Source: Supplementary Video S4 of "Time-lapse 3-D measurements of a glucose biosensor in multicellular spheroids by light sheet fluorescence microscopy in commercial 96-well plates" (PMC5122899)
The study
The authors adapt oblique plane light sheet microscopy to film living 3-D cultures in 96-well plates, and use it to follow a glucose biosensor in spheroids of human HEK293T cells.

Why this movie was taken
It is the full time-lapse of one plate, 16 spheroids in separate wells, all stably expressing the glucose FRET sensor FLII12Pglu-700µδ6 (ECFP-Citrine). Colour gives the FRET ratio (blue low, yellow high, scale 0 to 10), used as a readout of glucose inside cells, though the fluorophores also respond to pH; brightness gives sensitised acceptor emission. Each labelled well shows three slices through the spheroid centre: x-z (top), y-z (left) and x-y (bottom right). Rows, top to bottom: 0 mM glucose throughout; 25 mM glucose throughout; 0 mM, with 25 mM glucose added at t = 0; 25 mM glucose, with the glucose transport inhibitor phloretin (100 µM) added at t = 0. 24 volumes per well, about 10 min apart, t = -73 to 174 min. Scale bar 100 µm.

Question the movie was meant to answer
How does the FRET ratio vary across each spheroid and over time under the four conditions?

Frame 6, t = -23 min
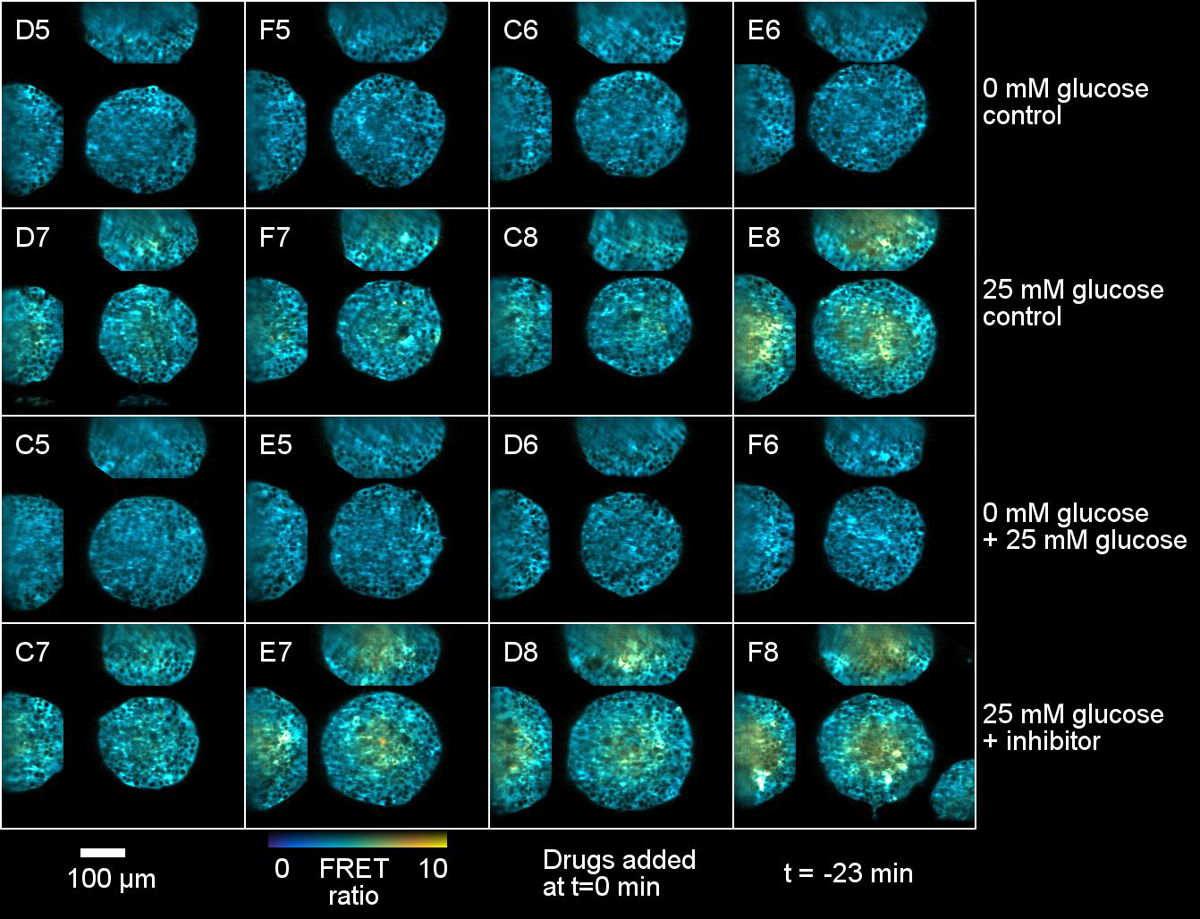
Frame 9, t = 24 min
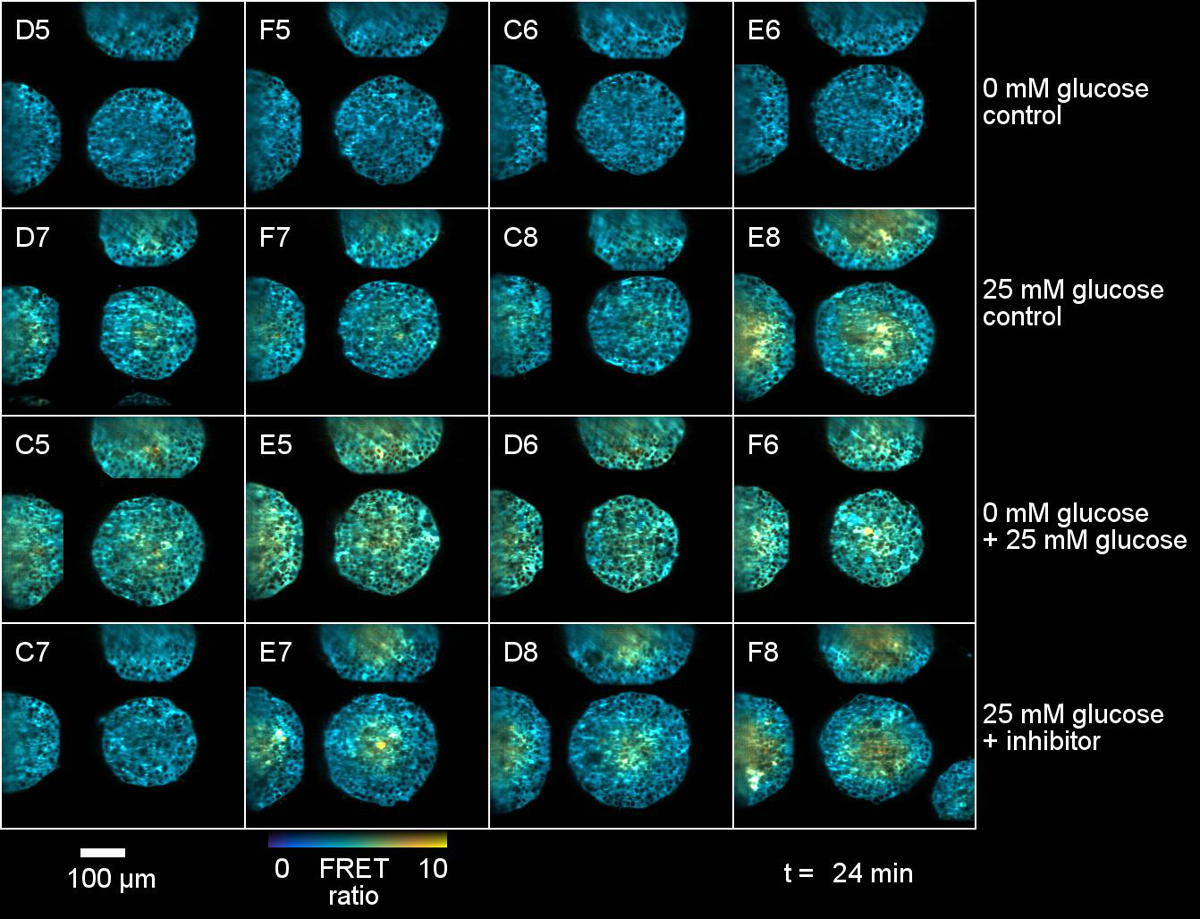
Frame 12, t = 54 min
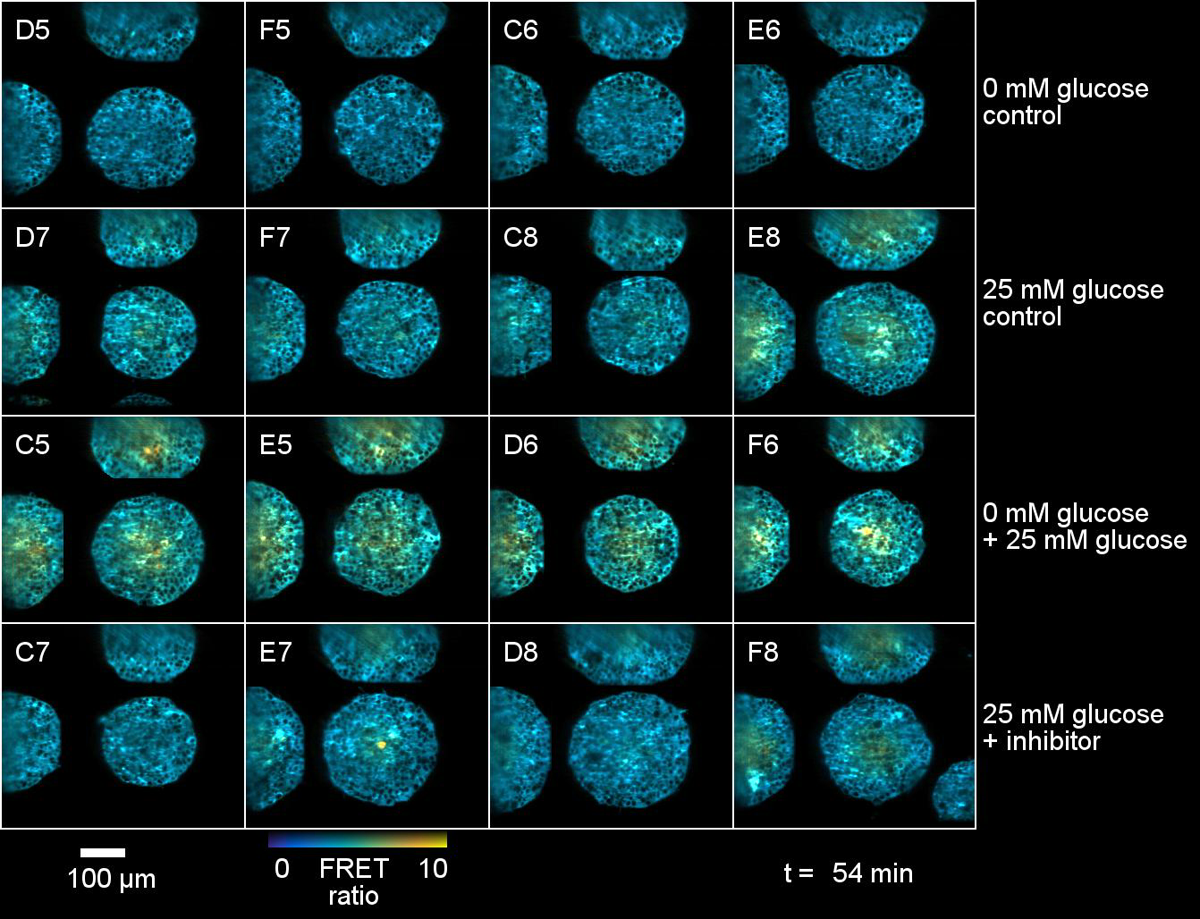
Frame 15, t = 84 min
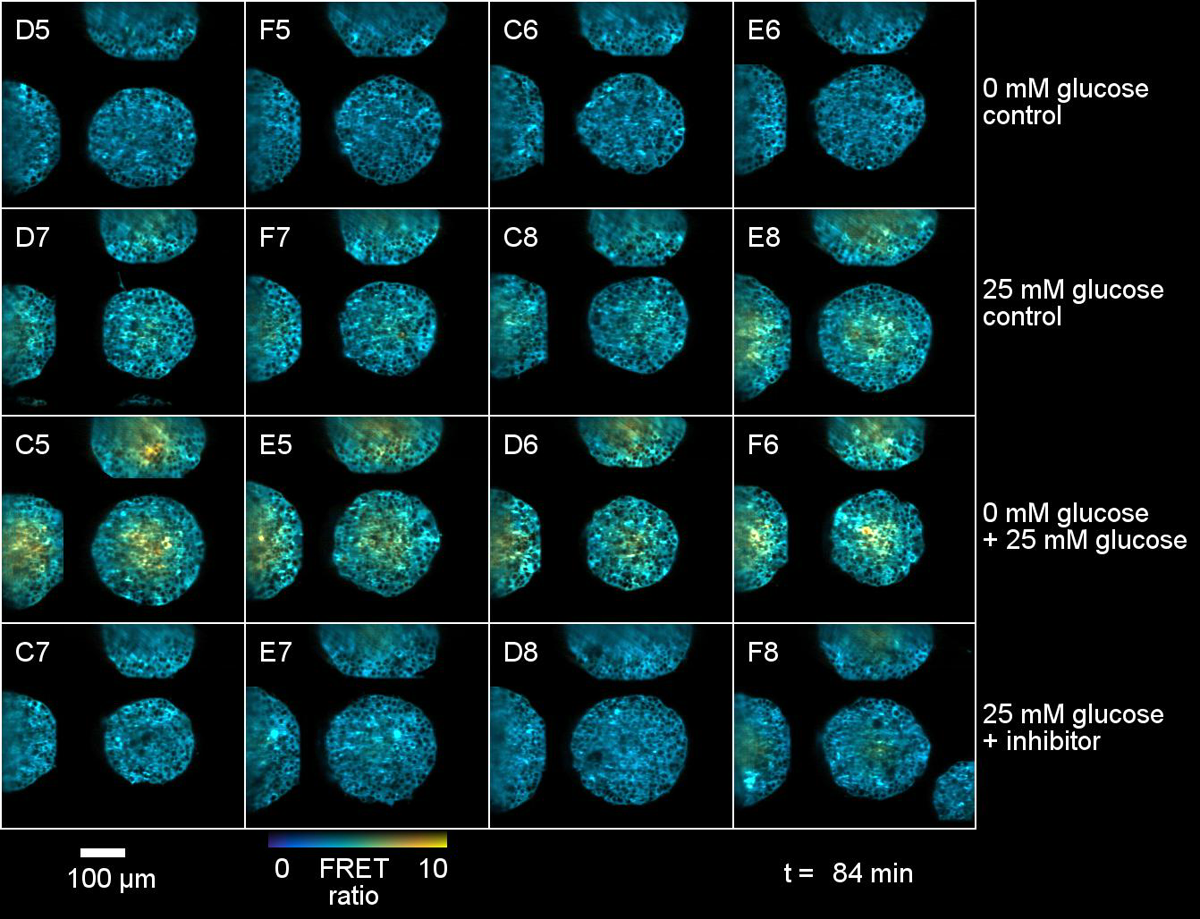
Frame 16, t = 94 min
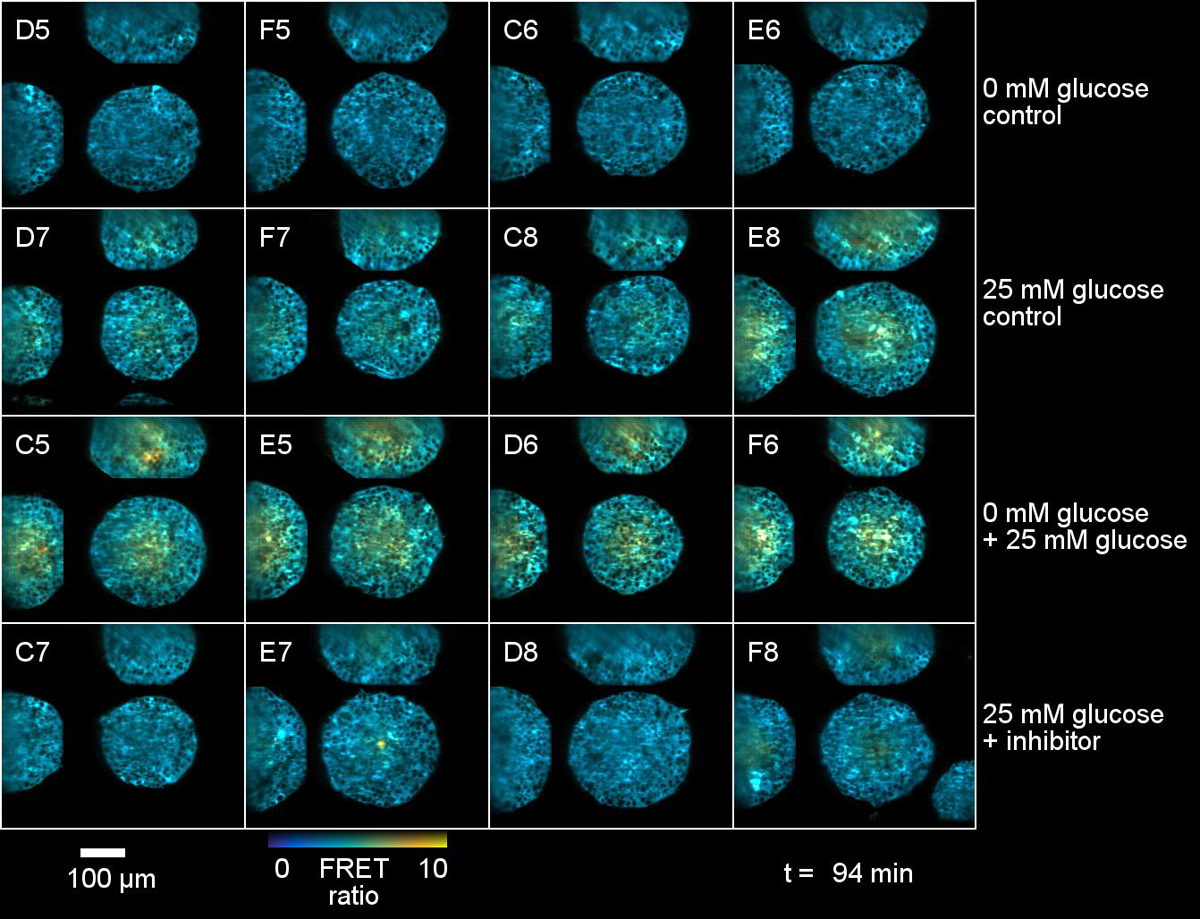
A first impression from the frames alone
D6's very high-ratio cluster is not seen before feeding, which argues against a sensor simply stuck high. Frames: the cluster is clear in x-y at frames 17 and 20-22, when the D6 outline is wide, and weak or absent when it is narrow. The D6 outline is also wide at frames 5-7, before or just as glucose arrives, and no such cluster is visible. I see no similar cluster in the glucose-free wells. Inference: if the slices at frames 5-7 cross the same depth, these cells need glucose to read high. That weakens the notes' idea of an unresponsive sensor. It favours cells that admit glucose but hardly phosphorylate it, or leaky or dying cells equilibrating with the 25 mM medium. The cluster could instead have formed later or lain outside the earlier slices.

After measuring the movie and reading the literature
Late glucose-signal hotspot in one refed cell ball
In one ball of human cells that was starved and then given glucose, a patch the size of one or two cells later shows a very high glucose-sensor signal that was not seen there in the two comparable earlier slices (before feeding and 14 minutes after), but the film cannot prove that these are the same cells or say why they became high.

The missing tests come first: no viability dye, no ATP or pH readout and no full D6 volume, so cell identity and cause are untested.

In the refed spheroid D6, one of four, a single patch about 20 µm across, one or two cells, reads far above its neighbours late in the film. The first reader argued that its absence before feeding speaks against a broken sensor. The observation holds, on thinner evidence than claimed.

At frames 17 and 20-23 the patch reads 6.3-6.7 against about 4.6 around it, always in one place. It comes and goes because the spheroid drifts in height. Late slices within 473.5-475.0 px of my depth gauge show it five times of five; late shallow slices, none of three.

Of the reader's three early frames only frame 6 (t=-23 min) matches in depth. It is ordinary. Frame 8, 14 minutes after feeding, matches frame 23 to 0.1 px and is also ordinary, 5.18 against 4.83. So two of two usable early slices lack the patch. Against this, the texture around the patch does not identify the plane uniquely: frame 8 resembles the shallow frame 24 (0.46) as well as frame 23 (0.41). A cell moving in, or lying microns away, remains possible.

The 14-minute slice matters. A glucose analogue reaches the interior in about five minutes (S9), so cells already leaky or poor at phosphorylation should have been hot. At least two C5 cells were: near 5.2 at 4 min, 6.5-7.0 at 14 min. If the planes match, D6's patch became hot later.

Persistent spots this strong occur in three of sixteen wells, D6, F6 and E7, and in none of the four glucose-free wells. This fits a need for glucose, but one glucose-free well, C6, has a weaker, brief spot (5.0 against 3.7).

My preferred cause, about one in three, is late cell failure: lost ATP or membrane integrity lets glucose fill the cell. Permeabilised cells in this paper reach 10-13, and E7's spot stays raised under a transport blocker. But D6 peaks near 7.4, the patch has not lost its sensor, the test for a missing nucleus is equivocal, and E7's spot was hot before the blocker and itself declined.

The paper reports shell averages (Fig 6, S5), and its Figure 4 times miss the patch. Cell-to-cell differences with this sensor are known (PMC8933717). What is left is one unreported patch in one spheroid. The deposited volumes could settle its identity and timing.

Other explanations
1. A hot cell moved into the plane, or lay a few µm outside f6 and f8 (about 25%). For: texture match is weak and non-specific, and a 1-2 px depth change is enough to lose the patch. x-z/y-z cuts do not cross it. Against: patch stays within about 1 px in f17-f23; f8 and f23 depth agrees to 0.1 px.
2. Sensor altered later (aggregation, cleavage, pH) without high glucose (about 20%). For: authors warn of pH; C6 has a weaker raised spot without glucose (5.0 v 3.7); E7's spot resists phloretin. Against: 0 of 4 glucose-free wells have a persistent spot; caspase cleavage of another ECFP-EYFP sensor lowers acceptor signal (PMC4394481).
3. Intact cells that admit glucose but barely phosphorylate it, from the start (about 15%). For: C5 cells hot by 4-14 min; F6 has a core spot from f8 on. Against: D6 spot ordinary at 14 min, although 2-NBDG plateaus in about 5 min (S9).
4. Sensor stuck high from the start at that spot (about 3%): contradicted by f6 and f8 unless rival 1 holds.
5. Noise or display artefact (about 2%): bright, five frames, one place, follows depth.

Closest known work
Nearest: PMC8933717 (opened): same sensor, cell-by-cell ratios in mixed populations (adipocytes, yeast). Same: cells differ in glucose signal. Left as new: one late, isolated hot patch inside a refed 3-D spheroid, n = 1.
PMC5122899 (opened): same data as shell averages; escin raises the ratio; no hot cells described.
PMC6879884 (opened): same sensor in airway cells; hexokinase inhibition raises cell glucose, still micromolar. Different cells, imposed treatment.
PMC3052386 (opened): glucose FRET sensor and hexokinases in CHO/HEK cells; mechanistic background.
PMC7556867 (opened): apoptotic HeLa cells lose ATP typically within 2 h of caspase-3 activation; makes delayed failure plausible, no glucose imaging in the passages read.
PMC4394481 (opened): light-sheet FRET of apoptosis in spheroids; acceptor falls, the opposite direction; different sensor.
PMC7900713, PMC5017477, PMC12829025: search hits, not opened.

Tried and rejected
Outline width as depth: replaced by lower edge; f5 too shallow, f7 too deep. Disappearance in f18, 19, 24 as biology: it is depth. Texture matching as proof of the same cells: tried unmasked and masked, not specific, so dropped as proof. Closer dating: f11 (471.7 px, contrast 0.52) is at the edge of the depth window, so onset could be by 44 min. S3 starved detector hits: those viewed are dim pixels in nuclear holes near the rim (brightness 0.16-0.27). E7 edge fit failed (returned 0); judged by in-plane frames. A firm 'no nucleus' claim: withdrawn after the minimum/mean test. 'No match in glucose-free wells': not fully upheld (C6).

